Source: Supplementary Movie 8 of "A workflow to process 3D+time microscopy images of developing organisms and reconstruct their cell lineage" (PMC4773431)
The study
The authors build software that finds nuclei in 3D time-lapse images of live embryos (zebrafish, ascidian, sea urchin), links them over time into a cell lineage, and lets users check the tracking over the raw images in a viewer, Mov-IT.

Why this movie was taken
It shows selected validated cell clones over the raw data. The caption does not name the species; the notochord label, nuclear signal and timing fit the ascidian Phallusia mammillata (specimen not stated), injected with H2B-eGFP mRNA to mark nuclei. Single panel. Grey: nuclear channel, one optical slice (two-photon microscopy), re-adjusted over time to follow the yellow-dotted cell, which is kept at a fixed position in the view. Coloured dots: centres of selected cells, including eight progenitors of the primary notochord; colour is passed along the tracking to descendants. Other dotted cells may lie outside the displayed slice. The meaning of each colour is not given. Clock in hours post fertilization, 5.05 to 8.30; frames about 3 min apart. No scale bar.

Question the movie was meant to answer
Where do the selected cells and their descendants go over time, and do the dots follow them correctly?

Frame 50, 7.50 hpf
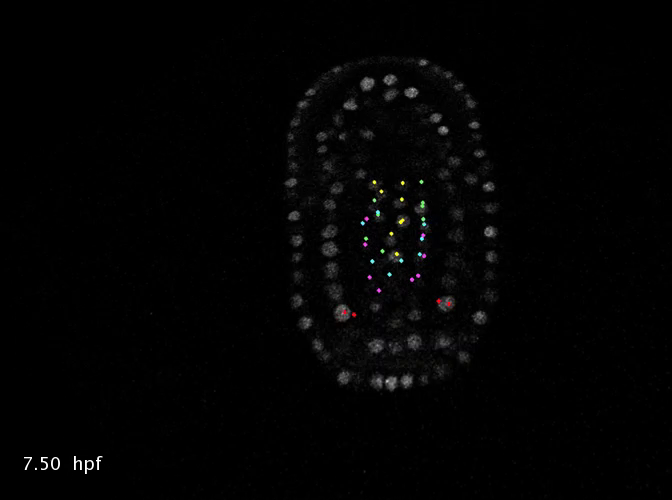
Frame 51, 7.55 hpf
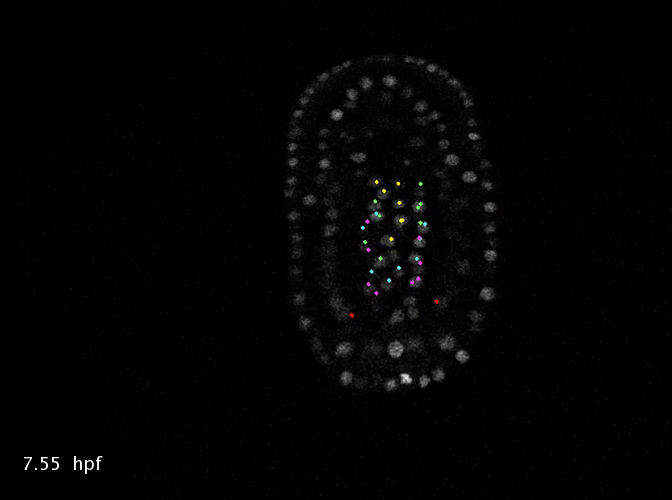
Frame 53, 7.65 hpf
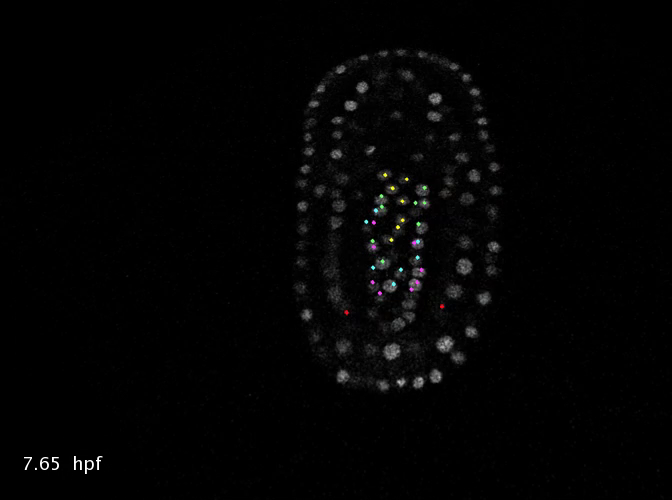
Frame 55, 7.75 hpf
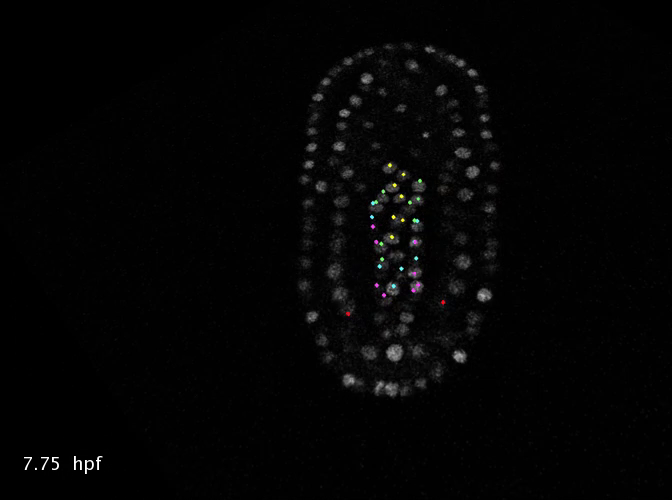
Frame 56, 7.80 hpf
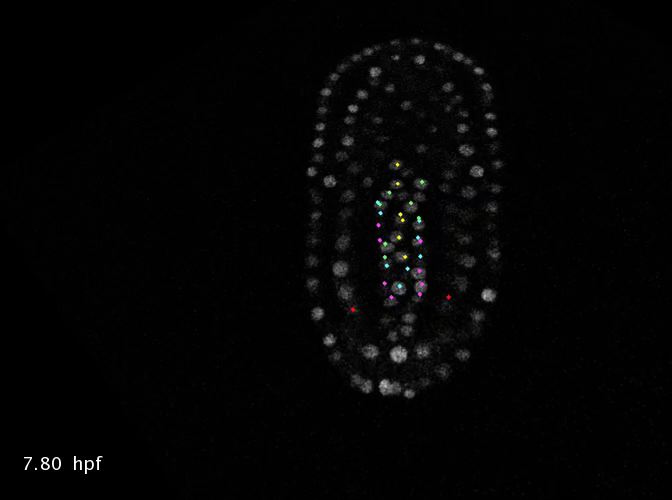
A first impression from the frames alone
Side-by-side yellow pairs turn into tandem pairs, and a flank cell inserts between two pairs. Seen: at 7.50-7.65 hpf the front four yellow cells form two levels, with one cell on each side at each level. By 8.05 the first two lie one behind the other. At 8.20 the eight yellow cells form four successive twos, the first three close together, at gradually increasing intervals, with other colours between them. The front green cell of the leading flank starts beside the front yellow cells and by 8.05 lies between the first and second yellow twos, a concrete case of neighbour insertion. Inference: each two may be a left-right homologue pair that reached the same axial level because the lineage is mirror-symmetric, then resolved locally into consecutive places. That would make rod order partly pair-based rather than freely mixed. One front yellow mark disappears at some intermediate times, so continuity is probable rather than proven.

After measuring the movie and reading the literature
Notochord sister cells swivel from side-by-side to tandem
In one sea-squirt embryo, the side-by-side cells at the front of the forming notochord are sisters from the same side of the body rather than left-right partners; two such pairs rotate into single file, and a neighbouring cell slots in between them.

What could not be tested comes first: there is one embryo, no depth information and no second clone movie, so repeatability and cause are open.

The sea-squirt notochord starts as a plate of cells and becomes a single row. The first reader saw yellow cells in twos that turn from side-by-side to one-behind-the-other, with a green neighbour slipping between two of them, and suggested that each two is a left cell and its right counterpart.

The movement is real in the two front pairs. The first lies 2 degrees from horizontal at frame 50, 33 at 55 and 84 at 61, closing from 28 to 9 px; the second turns slightly earlier. The rear two pairs do not show it. The one front green cell moves from beside the front yellows to between the first and second pairs by frame 61, and grey nuclei confirm the file at frames 62-66.

The pairs are not left-right partners. Two founders flank the midline at frame 3, divide at frames 10-11, and their four products divide at frames 31-38. Followed forward, 4 of 4 yellow twos are same-side sisters, ordered right, left, right, left. Random order would give that about 1 time in 100, but sisters are born adjacent, so it shows only that neighbours stayed together. The mothers were already in this order at frame 28.

The weak link is frames 42-47, when both front marks are hidden. A hold-out test recovered 26 of 26 visible dots, but failed for the left front cell, whose predicted place was 18 px off. A grey nucleus followed frame by frame, in steps of 7 px or less, bridges its gap.

Two results limit the story. In the whole file, 3 of 4 yellow sister pairs have no other cell between them, and 2 of 2 right green sister pairs appear split by yellow ones. And although 2 of 2 front yellow mothers divided crosswise, so did both left green mothers, while both right greens divided lengthwise. So crosswise division is not shown to be special to the front medial cells; tilt or misreading may contribute.

The source paper does not discuss this in the text, figures or supplement I examined. The nearest paper opened describes the same intercalation in Ciona without clone order; sister pivoting is reported in chick cartilage (abstract). A Ciona fate-mapping study I recall but could not retrieve may already cover it. I score this a new case of a known kind.

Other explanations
1. Left-right homologue pairs (first reader). Against: 4 of 4 twos trace to one mother each; the second pair's marks stay visible through most of f38-49 with small steps. It would need identity swaps between the two front pairs. About 7%.

2. Software swap or misplaced dot. For: the authors admit a few residual errors with depth; the left front cell fails the neighbour prediction. Against: caption says validated; raw nuclei match dots in the file at f62-66. About 8%.

3. Apparent rotation from view or slice change, or depth. Against: flanking rows stay upright while the two front pairs turn smoothly. Cannot be excluded as a part contributor, since depth is not shown. About 10%.

4. Sisters always stay together in the notochord. Against: 2 of 2 screen-right green sister pairs are, on the automatic tracks, split by a yellow pair at f66 (170/199 around 179,190; 207/225 around 212,220). Tracks ending at 199 and 207 come close at f60-65 and could be exchanged; both still lie behind the second yellow pair.

5. Crosswise last division is special to front medial cells. Against: both screen-left green mothers also divide crosswise (20 and 24 deg from the L-R axis), while the screen-right greens divide lengthwise (87 and 72 deg). So 4 of 8 measured mothers are crosswise, and the green pattern is not mirror-symmetric; view tilt or misreading may contribute.

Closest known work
Nearest opened: PMC2966392 (selected passages). Ciona notochord plate cells slide horizontally and intercalate mediolaterally into one file of 40; last-division angle measured in sagittal sections against the ventral epidermis. Same process; that angle does not distinguish the crosswise component seen here. Left as new: which sisters stay together in one Phallusia embryo.

PMC4892338 (opened): intercalation is biased exchange between medial or lateral neighbours. Covers the green insertion.
PMC7661463 (opened): review of ascidian notochord polarity; no clone order in passages read.
PMC5006582 (opened): fibronectin in Ciona intercalation; none found.
PMC4690324 (opened): Phallusia lineage with notochord cells traced to early tadpole; additional files not seen, and may hold the order.
PMC5634781 (abstract only): chick cartilage; sisters pivot into a column after mediolateral division. Same geometry, other tissue.

Recalled, not retrieved or opened: Carlson, Reeves and Veeman 2015, "Stochasticity and stereotypy in the Ciona notochord"; as I remember, rod order is partly stereotyped and last primary divisions run along the body axis. A lead only; it may already cover this.

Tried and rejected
Homologue-pair reading: rejected by back-tracing (4 of 4 twos are sisters). Automatic linking through f36-41: weak (14-22 of 20-29 dots matched at f37-41), so divisions were read by eye. Neighbour prediction for the left front cell: failed (18 px); replaced by a raw-nucleus chain. Crosswise division as a front-medial speciality: weakened by the left greens. Sister contiguity as a general rule: rejected by the right greens. All ten literature searches used; the most relevant fate-map paper was not retrieved. Correction to my first draft: Movie 2 (s3) is ascidian, not sea urchin, and has now been viewed.

